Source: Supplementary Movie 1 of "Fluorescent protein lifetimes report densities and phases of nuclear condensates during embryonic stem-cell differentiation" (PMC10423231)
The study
The authors ask whether the fluorescence lifetime of common monomeric fluorescent proteins depends on local density or crowding. They test purified proteins in solution and then apply lifetime imaging (FLIM) to nuclear condensates in mouse embryonic stem cells.

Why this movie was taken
It belongs to the in vitro tests; there are no cells. Purified recombinant mCherry (100 nM in the matching figure) was mixed with the crowding agent polyethylene glycol (PEG 6,000) at 25% fractional volume occupancy. Protein precipitates that gathered on the coverslip surface were imaged over time by confocal FLIM. Colour reports the mCherry fluorescence lifetime fitted in each pixel, not brightness; pixels with too few photons are not fitted and are presumably the black ones. The related figure uses a 0.5 to 1.5 ns colour scale, but no colour bar is printed here, so the scale is unconfirmed. Single panel, 49 frames. Frame interval and scale bar are not given; the methods state a field of about 50 × 50 µm for in vitro FLIM, which may not apply to this 64 × 64 pixel file.

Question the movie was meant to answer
What are the mCherry lifetimes in the precipitates, and how do they compare within a precipitate, between precipitates and over time?

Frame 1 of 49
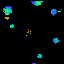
MCherry is a β-barrel protein that shields its chromophore from the solvent. After absorbing light, the chromophore either emits a photon or loses the energy as heat, and the balance between these routes sets its fluorescence lifetime, about 1.5 ns in solution in other work (PMC9829731). PEG takes up volume and favours protein-protein contact by depletion, so mCherry leaves solution and packs into precipitates that settle on the glass. Dense packing could shorten the lifetime by raising the local refractive index, which speeds emission, or by quenching between neighbours or strain on the barrel. The direction is not guaranteed: thickening the medium with glycerol shortened the lifetime of GFP but lengthened that of mCherry (PMC9829731). The experiment asks whether density changes the lifetime, and whether it does so uniformly.

Precipitation is already under way: separate compact aggregates sit on the coverslip, while the surrounding solution presumably yields too few photons to fit. Their mCherry is not in one common state. The largest complete precipitate has a core that differs in lifetime from part of its rim, whereas several smaller ones are nearly uniform inside yet differ from each other. A small aggregate beside the largest lies well apart in lifetime, as do a few isolated pixels, possibly tiny loose clusters or photon-poor fits. If the scale runs in the usual order, most precipitates sit toward its shorter-lifetime end, but that is unconfirmed.

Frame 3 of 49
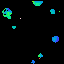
A small mCherry aggregate appears to join the largest precipitate. It was separate in the first frame; by the next it is gone, and a lobe now extends from the neighbour's near edge and stays there. That lobe has the neighbour's lifetime, not the distinct value of the free aggregate. Depletion attraction from PEG would favour such sticking, and the lobed outline suggests solid-like adhesion rather than liquid fusion. Contact may have changed the packing, but the first value could also have been a poor fit, or the aggregate may have drifted away.

The other precipitates stay separate and shift only slightly, as if loosely held on the glass. Their lifetimes vary from frame to frame within much the same range, and the gradient across one reverses between successive frames. The core-rim difference I described earlier is therefore not yet evidence of fixed internal states; fit noise or movement could produce it. The isolated outlying pixels do not persist, which fits passing clusters or photon-poor fits.

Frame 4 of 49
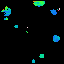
The largest mCherry precipitate did not hold its new lobe. A small aggregate now lies just off its edge with a gap between them, so my reading of a lasting attachment was too strong. If this is the same material, the two were only touching, or overlapping at this resolution, and the weak depletion attraction PEG provides could let such a contact break. The precipitate also loses fitted area on one side and turns ragged. Probably it is a porous, loosely packed clump that tilted or rearranged, though pixels dropping below the photon threshold would look similar.

Most other precipitates shift slightly the same way, which suggests flow or stage drift, but the small aggregate moves against that shift and so moves on its own.

Lifetimes show no common trend: the largest precipitate's interior and the one at the field edge change in opposite directions, and the rounded precipitate loses its side-to-side gradient. A progressive shared change in packing is not supported; fit noise and movement remain sufficient explanations.

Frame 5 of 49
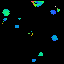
The largest mCherry precipitate regains a full, rounded outline within one frame, so my idea that it was a porous clump coming apart now looks less likely. A compact particle that moved during the scan, or briefly lost fitted pixels, would explain the ragged frame better. Its lifetime is also more uniform and differs from its previous interior value. The precipitate at the field edge does the opposite: a gap opens in its fitted area and its lifetimes spread widely. Mixed lifetimes therefore tend to accompany broken outlines, as movement or photon-poor fits would produce, and need not mean distinct packing states.

The small aggregate near the largest precipitate stays detached, which supports a separate particle. Precipitates shift in different directions, so they probably jostle independently on the glass. Small clusters newly appear, perhaps settling from solution. One lower precipitate keeps its lifetime while its neighbour's changes, so there is still no shared trend.

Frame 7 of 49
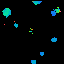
Two neighbouring mCherry precipitates come into apparent contact without becoming alike. Fitted pixels now bridge the gap, but one stays nearly uniform while its ragged companion keeps a broad, largely different spread of lifetimes. That favours two particles touching or overlapping over fluid mixing, although poor fits in the sparser companion could also maintain the difference.

The small aggregate beside the largest precipitate has vanished. The larger one now carries a short projection on that side, so renewed contact is possible, but so is loss from focus or below the photon threshold. I suggested that newly seen clusters were settling; one has gone, and the central group disappears and then returns nearby, so a dim particle hovering near the detection limit is likelier there.

One lower precipitate's lifetime shifts the same way in two successive frames, while its neighbour's reverses. Local movement or rearrangement is possible, but a shared change in packing remains unsupported.

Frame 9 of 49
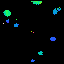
The small mCherry aggregate reappears beside the largest precipitate, then lies farther away, so whatever contact they made did not become fusion. This fits weak, reversible sticking, or a mobile particle that briefly left focus. Its lifetime swings across much of the range in one frame, from one side of its neighbour's value to the other. A wholesale change in packing that fast seems unlikely; few photons, or a different particle arriving, explain it more simply.

In the largest precipitate, a central band differs from its flanks, then a differently oriented band replaces it while the average also shifts. That further weakens the case for a stable dense core.

The touching pair now barely connects, and the shrunken, ragged companion has moved closer to its neighbour's lifetime. The contrast I stressed earlier therefore was not a durable difference in state. Two lower precipitates shift in opposite directions over these frames, so a common change in crowding still lacks support.

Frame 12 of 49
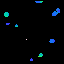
The largest mCherry precipitate loses roughly half its fitted area, mostly between two successive frames, and stays small in the next; the one at the field edge also shrinks. Shared dissolution or bleaching is unlikely to be the whole story, because the compact oval precipitate keeps its size and the ragged member of the touching pair fills out again. Local loss of material or particles shifting out of focus are both possible. The largest precipitate's lifetime also shifts as it shrinks, so a different part of it may now be sampled.

The oval's lifetime barely moves and remains distinct from the largest precipitate's in every frame here, so lasting differences between precipitates look better supported than fixed zones within one. The small aggregate beside the largest precipitate again swings across much of the range and back, as few photons would produce.

The pair reconnects with nearly matching lifetimes, after differing strongly one frame earlier. A notch still separates the two lobes, favouring adhesion or overlap over fusion.

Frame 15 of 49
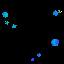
The oval mCherry precipitate grows in fitted area in every frame, to about two and a half times its starting size, and ends larger than the precipitate I have been calling the largest. No neighbour visibly joins it, so it may have gathered unseen protein or small clusters, or moved further into the focal plane. The latter seems simpler, because the field-edge precipitate dwindles and disappears and the pair's ragged member thins to a strand. Precipitates are evidently changing independently rather than dissolving together.

The oval's lifetime proves less steady than I described, but its difference from the formerly largest precipitate lasts. It lengthens for one frame on a conventionally ordered scale, narrowing the gap, then shortens and breaks into unequal zones, yet it stays the shorter-lived of the two in all three frames, as in every earlier one. Several other precipitates lengthen in that same frame and largely return in the next, while one lower precipitate alternates throughout. Such reversals argue for fit or acquisition variation more than real repacking, superimposed on an order that persists. The pair's compact member changes less, whereas its failing companion gives extreme, scattered values, as sparse photons would.

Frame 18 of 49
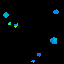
The oval mCherry precipitate has stopped growing: its fitted area holds or shrinks slightly. A particle moving into focus and staying there fits this better than steady gathering of protein. Inside it, the zones nearest the scale's usual short-lifetime end move from one side to the other and back, too fast for plausible repacking, so they still look like fit noise or particle movement.

The compact member of the former pair sheds its ragged companion, whose last pixels roughly match it in lifetime before vanishing. This fits separation or loss from focus, and fusion cannot be excluded, though the compact particle gains no lasting area. The compact member's lifetime is the steadiest here and, like the oval's, stays shorter than the formerly largest precipitate's in each frame, so a lasting difference between precipitates gains support.

One lower precipitate jumps in lifetime for a single frame without changing size, then returns. The dim group in the open centre reappears for one frame with scattered, extreme values, consistent with a particle near the photon threshold. No shared trend emerges.

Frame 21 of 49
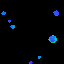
The formerly largest mCherry precipitate and the compact survivor of the old pair both shift toward the scale's usual short-lifetime end, the first in steps over successive frames. Their order is preserved, so the lasting difference between them stands, although the survivor's value is no longer as steady as I described. Tighter packing could shorten both lifetimes, and one lower precipitate also jumps toward the short end and stays there. The other lower precipitate drifts slightly the opposite way, so the whole sample is not changing together.

The oval precipitate breaks into arcs and scattered patches for one frame, then returns to a full, rounded outline. Such rapid recovery fits movement during the scan or failed fits better than real fragmentation. It ends with a contrasting rim, but one frame earlier much of its interior resembled that rim, so a stable shell is not established.

A compact precipitate lies just inward of the small aggregate and has been present in every frame so far; it is distinct from the dim group in the open centre, which does not appear here. This central neighbour loses the strongly mixed lifetimes it had at frame 18 and drifts closer to the aggregate. A gap still separates the two.

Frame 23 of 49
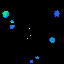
The formerly largest mCherry precipitate more than doubles its fitted area over two frames, while its lifetime moves back toward the longer end of a conventionally ordered scale. I had suggested that tighter packing might explain its earlier shift; this quick reversal weakens any idea of progressive compaction. No neighbour joins it, so it probably moved back into focus, with loosened or newly gathered protein less simple alternatives. One flank keeps a clearly different lifetime, which could be local packing or movement during the scan.

The oval shrinks over the same frames and loses its contrasting rim at once, so that rim was not a stable shell. The compact survivor barely changes in lifetime and remains apart from the formerly largest precipitate, so the lasting between-precipitate difference holds.

The small aggregate and its central neighbour end with their lifetime order reversed but stay separate, again without fusion. Three isolated pixels at one scale extreme are probably photon-poor fits.

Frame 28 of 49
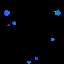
The small mCherry aggregate and its central neighbour meet and then part. Their fitted pixels join for two frames, reaching nearly matching lifetimes in the second, before a gap reopens with the smaller particle on another side. If these are the same two particles, they stuck weakly and rolled past each other rather than fusing, as depletion attraction from PEG could allow, though overlap at this resolution would look similar. The central particle's one-frame jump toward the far end of the scale reverses at once, fitting sparse photons.

The formerly largest precipitate moves in every frame toward the scale's usual short-lifetime end, with little net loss of area until the last step. It now overlaps the other large precipitates, ending an order in which it had been longer-lived than the compact survivor in every earlier frame. The lasting difference was therefore real as an observation but not permanent. Focus alone explains this shift less well; local repacking is possible, but its lifetime has moved both ways, so steady compaction is not established.

The large precipitate nearest the lower pair shrinks sharply over the last two frames, while its lifetime falls back from a one-frame rise to about its earlier value. It probably leaves focus, although material loss cannot be excluded.

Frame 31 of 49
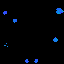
The mCherry precipitates keep trading visible area, which fits loosely held particles moving through the focal plane better than one shared gain or loss of protein. The formerly largest precipitate loses well over half its fitted area, mostly in one step, and stays small, while the large one nearest the lower pair regains some area, unevenly, with no neighbour joining it. That partial recovery favours focus over the material loss I allowed for there. The small aggregate dwindles to a single pixel and disappears, still separated from its central neighbour, which gains no area, so fusion is not supported.

In the penultimate frame, several precipitates shift toward the usual long-lifetime end while two shift the opposite way, and most return by the next. A common change in crowding should not split the sample like this, so fit noise remains the simpler cause of that step. By the last frame, however, every lasting precipitate lies toward the short-lifetime end. The formerly largest, the upper member of the lower pair and the central neighbour were clearly longer-lived at frame 1, so some mCherry may have come to sit in denser packing, or bleached, even though others began nearly this short. The lower pair ends nearly alike after a wide split, without contact. A scattered new cluster appears at the opposite side from the regrowing precipitate, probably near the photon threshold.

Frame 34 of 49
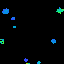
The sparse mCherry clusters here mostly lean toward the usual long-lifetime end instead of scattering both ways. The new small particle beneath the upper neighbouring pair, the group at the near edge and the thin strand beside the lower pair all do so, qualifying my view that random fit noise explains such outliers. Looser packing could lengthen their lifetimes, but fit bias at low photon counts or signal from dissolved mCherry could too.

The smaller precipitate of the upper pair at frame 31 more than doubles in area with no visible joining. Its lifetime shifts in the first step and then largely holds, while its neighbour shrinks and its lifetime reverses. Movement into and out of focus remains likelier than exchange of protein.

The precipitate at the far edge stays in the short-lifetime range for two steps, then jumps toward longer values as its outline turns jagged, probably from movement or poor fits. The one nearer the lower pair shortens for two frames and returns, arguing against progressive compaction.

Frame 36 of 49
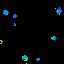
The compact mCherry precipitate of the lower pair roughly doubles its fitted area over two frames, and its lifetime shifts in both steps toward the usual long-lifetime end. Looser packing could do both, but the longest values border a newly opened unfitted gap, where photons are probably scarce, so movement through focus with fit bias is at least as likely. No visible neighbour joins it.

The small particle beneath the upper pair now spans much of the short-to-middle range, so the long-lifetime lean I reported for sparse clusters does not hold for it; the group at the near edge and the strand's remnant still lean that way.

The far-edge precipitate reverses its jump at once as its outline becomes more compact, as movement or poor fits would allow. The precipitate nearest it becomes uniformly shorter-lived, then splits into contrasting sides, while the smaller upper neighbour swings longer and returns. These opposing, quick reversals still give no sign of shared compaction.

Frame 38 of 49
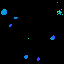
The lower pair of mCherry precipitates shifts in opposite directions in both steps: the compact one becomes shorter-lived (in a conventionally ordered scale) and then slightly lengthens, while its companion lengthens and then drops to the short end. The compact one also closes its gap and shrinks, so the loosening I considered has not lasted. The companion's lifetime changes almost uniformly at frame 37, and throughout the movie so far its values differ far more between frames than within one. Independent pixel noise cannot do this; fits that pool neighbouring photons could, as could movement or rapid repacking. A uniform interior is therefore weak evidence of one packing state.

The larger upper precipitate expands yet barely changes lifetime, probably moving into better focus with ample photons. Its smaller neighbour shrinks and ends near it in lifetime, without contact. The far-edge precipitate frays into a sparse, longer-lived network, again pairing broken outlines with altered fits. The particle beneath the upper pair drifts toward the near edge on its own. The strand briefly enlarges with short and longer lifetimes, undoing its long-lifetime lean, then disappears along with the near-edge group.

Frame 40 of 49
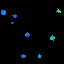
A mCherry cluster takes shape in the open centre. It starts as a single fitted pixel, becomes a ragged hook with mostly longer lifetimes, then a filled, compact particle mainly in the short-lifetime range of a conventionally ordered scale. Compaction from a loose cluster could do this, but with so abrupt an appearance, a particle settling or drifting into focus while its fits improve seems simpler. Its last long-lived pixels lie at one edge, where photons are probably scarce.

The lower pair again shift in opposite directions. The companion leaves the short end, becomes mixed, and ends uniform but longer-lived than its neighbour, reversing their order, and the two move apart. The particle beneath the upper pair turns back from its drift toward the near edge and approaches the smaller neighbour without contact.

The upper precipitates end shorter-lived, whereas the one below the far-edge network ends longer-lived despite a filled outline. Broken outlines therefore do not explain every long fit, and shared compaction remains unsupported.

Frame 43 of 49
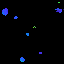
The far-edge mCherry network becomes a mostly filled, almost uniformly short-lived precipitate in one step (on a conventionally ordered scale), after two frames of scattered, extreme lifetimes. Sudden compaction could do this, but a particle returning to focus with more photons per fit is simpler. The precipitate below it goes the other way: its lifetime shortens, then it breaks into fragments and disappears. The longer value I used against a link with broken outlines therefore lasted only briefly.

The central particle becomes uniformly short-lived, lengthens and then shrinks as it shortens again, so I see no continuing compaction. The small particle beneath the upper pair thins and vanishes without enlarging its neighbour, giving no sign of fusion. The larger upper precipitate grows and briefly shows a longer-lived interior zone, which is gone by the next frame.

The lower pair separate further. The companion alternates between lifetimes and ends tiny but short-lived, so small visible size alone does not produce long fits.

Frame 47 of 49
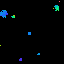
The far-edge mCherry precipitate leaves the short-lifetime range (on a conventionally ordered scale) in one step and stays longer-lived for three frames, at roughly the fitted area it had before. It thereby returns to the longer values it showed as a frayed network, so its two short frames look more like the exception. Local loosening is possible, but its ragged outline and stray outlying pixels also fit low photon counts or drift through focus.

The larger upper precipitate lengthens, only partly returns, then turns spiky with an unfitted gap yet largely keeps its lifetime, so a broken outline alone does not shift the fit. Its smaller neighbour alternates and ends longer-lived at nearly unchanged size. The central particle broadens into a mixed, open arc just as the dwindling cluster beside it vanishes. It is small and uniform again in the next frame, so any contact left no lasting gain.

The compact precipitate of the lower pair shrinks sharply at once but ends short-lived, while its companion flips to longer values. Opposite shifts still argue against a shared change in crowding.

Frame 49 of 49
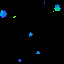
MCherry ends the movie in separate precipitates that still differ in lifetime, so crowding has not driven them visibly toward one packed state. Their histories differ too. On a conventionally ordered scale, the larger upper precipitate, which was the largest at frame 1, has become clearly shorter-lived across the movie, and the companion in the lower pair has shortened as it shrank. The far-edge precipitate has instead ended longer-lived, and the compact lower one shows no net trend.

The larger upper precipitate opens into a mesh with scattered longer lifetimes, then is filled and mostly short-lived one frame later. Movement during the scan or photon-poor fits explain this better than taking apart and rebuilding a solid clump. Its small neighbour flips short and then long, without joining it. The far-edge precipitate partly shortens as it grows, then splits into a shorter-lived and a longer-lived side; the sustained loosening I considered has not held. In contrast, the lower pair keeps its lifetime order and the central particle stays mainly short-lived, despite changing outlines.

Lifetimes thus vary within precipitates, between them and over time. Uneven packing may contribute, but without brightness or density maps this movie cannot separate it from bleaching, fit noise and focus.

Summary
MCherry shields its chromophore inside a β-barrel, and the balance between light emission and heat loss sets its lifetime. PEG takes up volume and favours protein contact by depletion, so mCherry leaves solution and packs into precipitates on the glass; dense packing could shorten the lifetime by raising the refractive index or by quenching. Precipitates already exist at frame 1, so their formation is not seen, and times can be given only as frame numbers. Precipitates then jostle independently, touch or overlap and part (a pair at frames 6–17, two small ones at frames 25–26), and gain or lose fitted area without visible lasting fusion. Total fitted area falls by nearly half between the first and last quarters, partly because one precipitate leaves at the field edge. On a conventionally ordered scale, the precipitate that is largest at frame 1 can be followed throughout and becomes clearly shorter-lived, mostly by frame 31. The companion in the lower pair also shortens as it shrinks, the far-edge precipitate ends longer-lived, and others change little. Much larger frame-to-frame swings overlie these drifts and are not shared between precipitates; focus, movement and photon-poor fits probably explain many of them.

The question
Partly answered. Apparent lifetimes vary within precipitates (frames 1, 36 and 49), between them and over time. Fixed internal zones are not supported. Differences between precipitates can last: the largest is longer-lived than the compact one across the field in every frame from 1 to 27, and than the oval one from 1 to 20, before the gaps close. Absolute values are not readable without a colour bar. If the related 0.5–1.5 ns scale applies in the usual order, most fitted area lies in its short-to-middle range, below the 1.5 ns reported for mCherry in solution (PMC9829731). This would fit crowding shortening the lifetime, although mCherry's lifetime lengthened in viscous glycerol (PMC9829731). The movie shows no dilute control, density map or photon counts, so it cannot establish cause or separate uneven packing from fit noise.

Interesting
First, precipitates touch and separate without rounding into one. This could mean solid-like particles held by weak, reversible attraction. I am moderately confident that fusion is absent, less so that they touched, since they may only have overlapped. Fast three-dimensional imaging and FRAP would test this.

Second, a small precipitate can change lifetime almost uniformly in one frame (lower companion, frame 37), and the lower pair typically varies several times more between frames than within one. Rapid repacking or altered hydration is possible, but pooled fits, movement or focus seem likelier. Repeated imaging of immobilised precipitates, with raw decays and a reference dye, would distinguish these.

Third, the precipitate largest at frame 1 shortens until its position above the scale's short end is roughly halved, even when only frames of similar fitted area are compared. Slow ageing, compaction or photodamage could do this. I am fairly confident of the drift in this precipitate, but not of its cause or generality, because it reversed along the way (frames 22–24) and others differ. In the companion movie at 33% PEG, the field as a whole shifts the other way, which makes a fixed acquisition drift less likely, though different particles enter that field. Tracking many precipitates with density measurements, at several light doses, would test ageing against photodamage.

